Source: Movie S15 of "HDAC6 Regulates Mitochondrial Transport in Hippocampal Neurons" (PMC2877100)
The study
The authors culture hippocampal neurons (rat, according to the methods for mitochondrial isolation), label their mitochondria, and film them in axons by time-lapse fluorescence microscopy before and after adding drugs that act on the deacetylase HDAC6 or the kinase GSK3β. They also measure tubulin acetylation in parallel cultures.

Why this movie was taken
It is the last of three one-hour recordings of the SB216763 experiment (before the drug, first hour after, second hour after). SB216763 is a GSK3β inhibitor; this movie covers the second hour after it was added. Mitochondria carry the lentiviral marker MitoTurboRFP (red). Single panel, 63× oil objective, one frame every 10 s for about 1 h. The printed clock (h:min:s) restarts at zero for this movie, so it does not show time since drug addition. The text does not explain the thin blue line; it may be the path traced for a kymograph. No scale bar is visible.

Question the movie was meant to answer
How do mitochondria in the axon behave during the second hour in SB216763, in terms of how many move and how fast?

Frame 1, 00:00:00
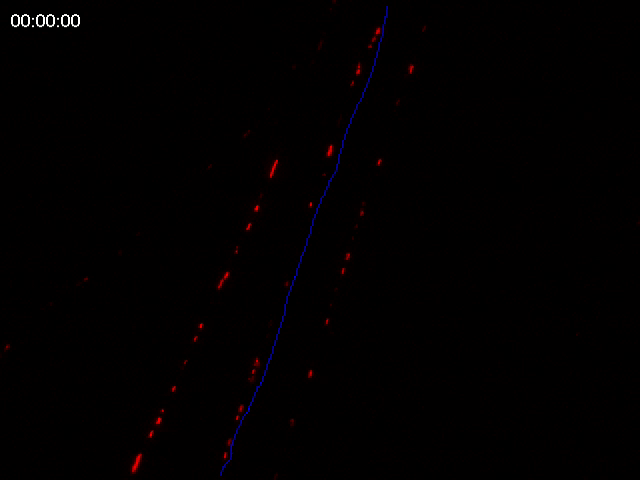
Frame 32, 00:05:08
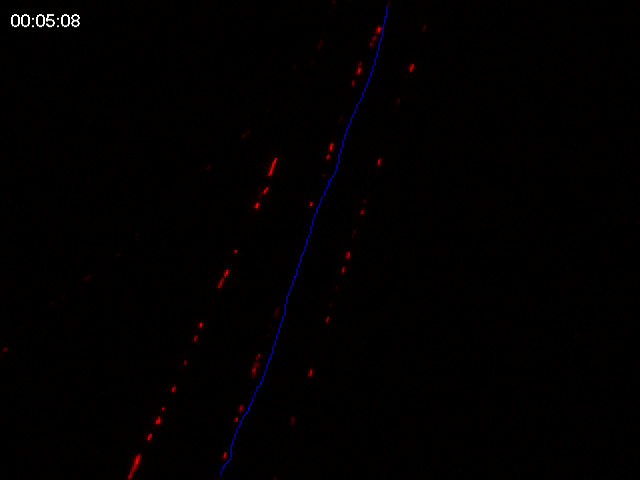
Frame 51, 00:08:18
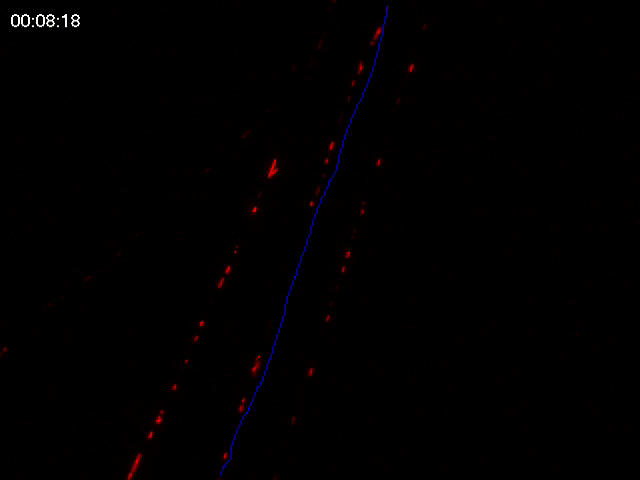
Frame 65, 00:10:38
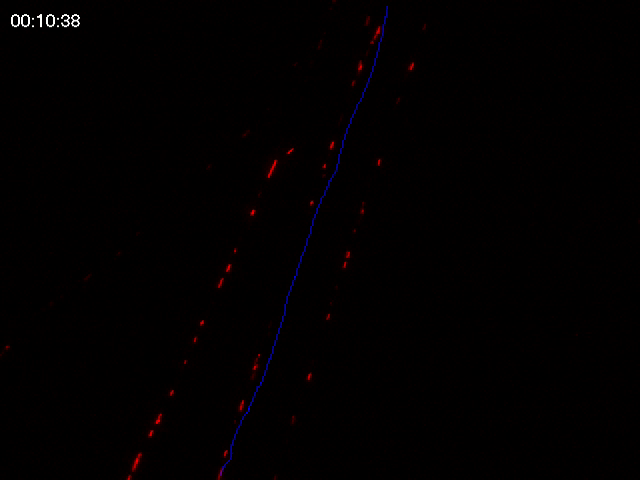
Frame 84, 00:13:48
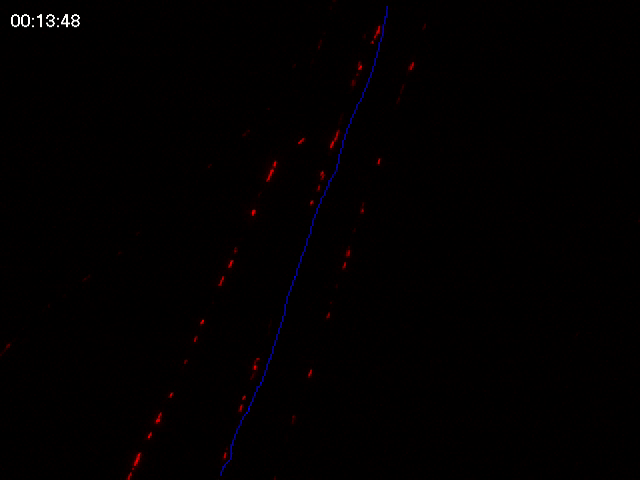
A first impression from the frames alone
Two 'parked' mitochondria creep toward each other all hour and end almost touching. Seen in frames: the upper half of a rod-like pair separates from its partner in the first ten minutes. It then climbs in small steps to the end of the hour, while the lower half stays put. The bright mitochondrion above it moves slowly the other way. Their gap shrinks to a small fraction of its starting length, and they finish in a tight group at 59:49. The notes call these organelles parked, so a moving/stationary threshold would miss them. Inference: an ultraslow mode exists, such as weakly engaged opposed motors, repeated anchor slip, or capture at a local site such as a presynapse or calcium or ATP demand. Whole-axon drift is unlikely because they move in opposite directions and fixed neighbours lie close by.

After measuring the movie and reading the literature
One "parked" mitochondrion creeps along its axon all hour
In a nerve-cell axon, one mitochondrion that standard counting would call parked crept about 43 pixels (roughly 9 µm) in an hour, past a fixed mitochondrion, and ended beside a neighbour; across 175 long-lived mitochondria in six movies only 7 showed such directed creep, some of them probably without drug, and neighbours moved apart as often as together.

The first reader was right about what the movie shows, and partly right about what it means. The needed mechanism tests (synapse, syntaphilin, calcium or ATP markers) cannot be run on these movies, and the test for a drug effect came out against it.

On the left axon, the upper half of a mitochondrial pair leaves its partner and creeps upward all hour, about 43 pixels or roughly 9 µm at an inferred scale. It is one organelle throughout: forward and backward tracks agree, and fast passers are seen separately. It is not drift or axon shortening, because four faint mitochondria on the same axon stay within about 4 pixels and the creeper overtakes one after 12 minutes beside it. Its motion is directed (p=5e-5; p=0.0008 in a separate field-relative track, the only one of 31 in this movie to survive correction). None of 117 nearly immobile organelles reaches p<0.01, so the test is calibrated.

"Toward each other" is weaker. The upper mitochondrion moves about 13 pixels, and its bias depends on the reference: none against its own axon (p=0.24), some against the field (p=0.003). A mobile mitochondrion merges with it in frames 8-15, so its early identity is uncertain. Over S13-S15, 6 of 16 adjacent gaps on this axon shrank and 6 grew. The meeting needs no attraction, although one is not excluded.

Directed creep is uncommon: 7 of 175 persistent organelles, in S15 (3/31), S14 (2/36) and S1 (2/22), with none in S13, S7 or S10. Three of the seven survive correction. A creeper also meets its neighbour in S14.

The order of the movies matters. S13, captioned "before", runs straight into S15, "second hour" (correlation 0.95 at zero shift), and S14's end best matches S13's start. Blue-line kymographs of S14 and S13 resemble Fig. 3B's "Before" and "1st hr". The S13 and S14 captions are probably exchanged, so the S14 creep was probably before the drug; S1 is captioned as before tubacin. The three SB216763 movies are one culture.

The best reading is stop-and-go motion of a partly anchored mitochondrion; motors and anchors are inferred. The paper counts only mitochondria crossing the whole field and its kymographs follow another axon, so it does not report this. The nearest known result is slow directional motion and pausing near parked mitochondria, on a sub-second scale (PMC6579510). Bulk drift of docked mitochondria at similar hourly speed (PMC5544698) and misscoring of slow organelles as stationary (PMC5084152) are also known. What remains new is only the hour-long solitary creep.

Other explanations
1. Attraction to, or capture at, a common site (synapse, calcium, ATP demand): 13%. For: both end close together, a similar meeting in S14, the 12-min dwell at a fixed mitochondrion, and the field-relative p=0.003 for the upper one. Against: gaps shrink and grow equally (6 and 6 of 16), and the creeper leaves the dwell site. No marker to test it.
2. Axon shortening, stretching or stage drift: 3%. Against: fixed landmarks within about 4 px, one overtaken. For: axons in this field slide relative to each other by about 10 px.
3. Replacement by fast arrivals: 2% for the lower organelle (continuous track; fast passers seen separately); about 15% for the upper, frames 8-15 only.
4. SB216763 as a contributing cause: 5%. For: S15 has the most organelles displaced >10 px (8/31, against 4/36 in S14, 3/20 in S13). Against: directed creepers are 3/31 in S15, 2/36 in S14 (probably the true pre-drug hour), 0/20 in S13 and 2/22 in S1 (before tubacin). One culture; not testable further here.
5. Purely diffusive wander of both: 7%. Against: lower p=5e-5 and 0.0008. For: it was chosen after the fact, and most large movers do not reach p<0.01 (11 of 18).
Rivals 3 (upper) and 4 can coexist with the best explanation.

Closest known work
Nearest: PMC6579510 (opened; zebrafish sensory axons). Same: slow directional states in both directions, more pausing near a stationary mitochondrion, and anchor-plus-motor engagement proposed. Differs: about 0.45 s and 0.3 µm, not an hour. What is left as new: only the duration, an hour-long net creep of a single organelle past fixed neighbours.
PMC5544698 (opened; growing chick and Aplysia neurons): docked mitochondria advance about 18 µm/h with bulk microtubules; cites Miller & Sheetz 2006 (not opened). Same speed scale; differs because it is coherent bulk movement.
PMC5084152 (opened): 0.05 µm/s threshold; low-sustained-speed "dynamic pause" organelles were scored stationary in earlier work. Differs: seconds.
PMC7896009 (opened): axon-terminal mitochondria turn over in hours; population measure.
PMC2515853 (opened): frame-difference motility scoring; no hour-long creep in the passages read.
PMC3823856 (not opened, abstract only): docked mitochondria mark bulk translocation. PMC3425572 (not opened, abstract only): HDAC6 inhibitor and mitochondrial transport.

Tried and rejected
Rejected: stage drift or axon strain; fast replacement of the lower organelle; convergence as a rule (6 gaps shrink, 6 grow, of 16); a drug effect (counts above).
Not settled: the upper organelle's bias (p=0.24; p=0.003).
Discarded: argmax landmark tracks that jumped.
Limits: counts of organelles over 10 px differ slightly between the two versions of the tracker (S15 7 or 8, S13 4 or 3) because end positions were averaged differently. Linking allows at most 6 px per minute, so fast movers are excluded. Field-relative drift removal can leave local axon sliding in the displacement. S1, S7 and S10 are other fields, not matched controls.
Not run, because the movies carry no marker: synaptic, syntaphilin, calcium or ATP tests.

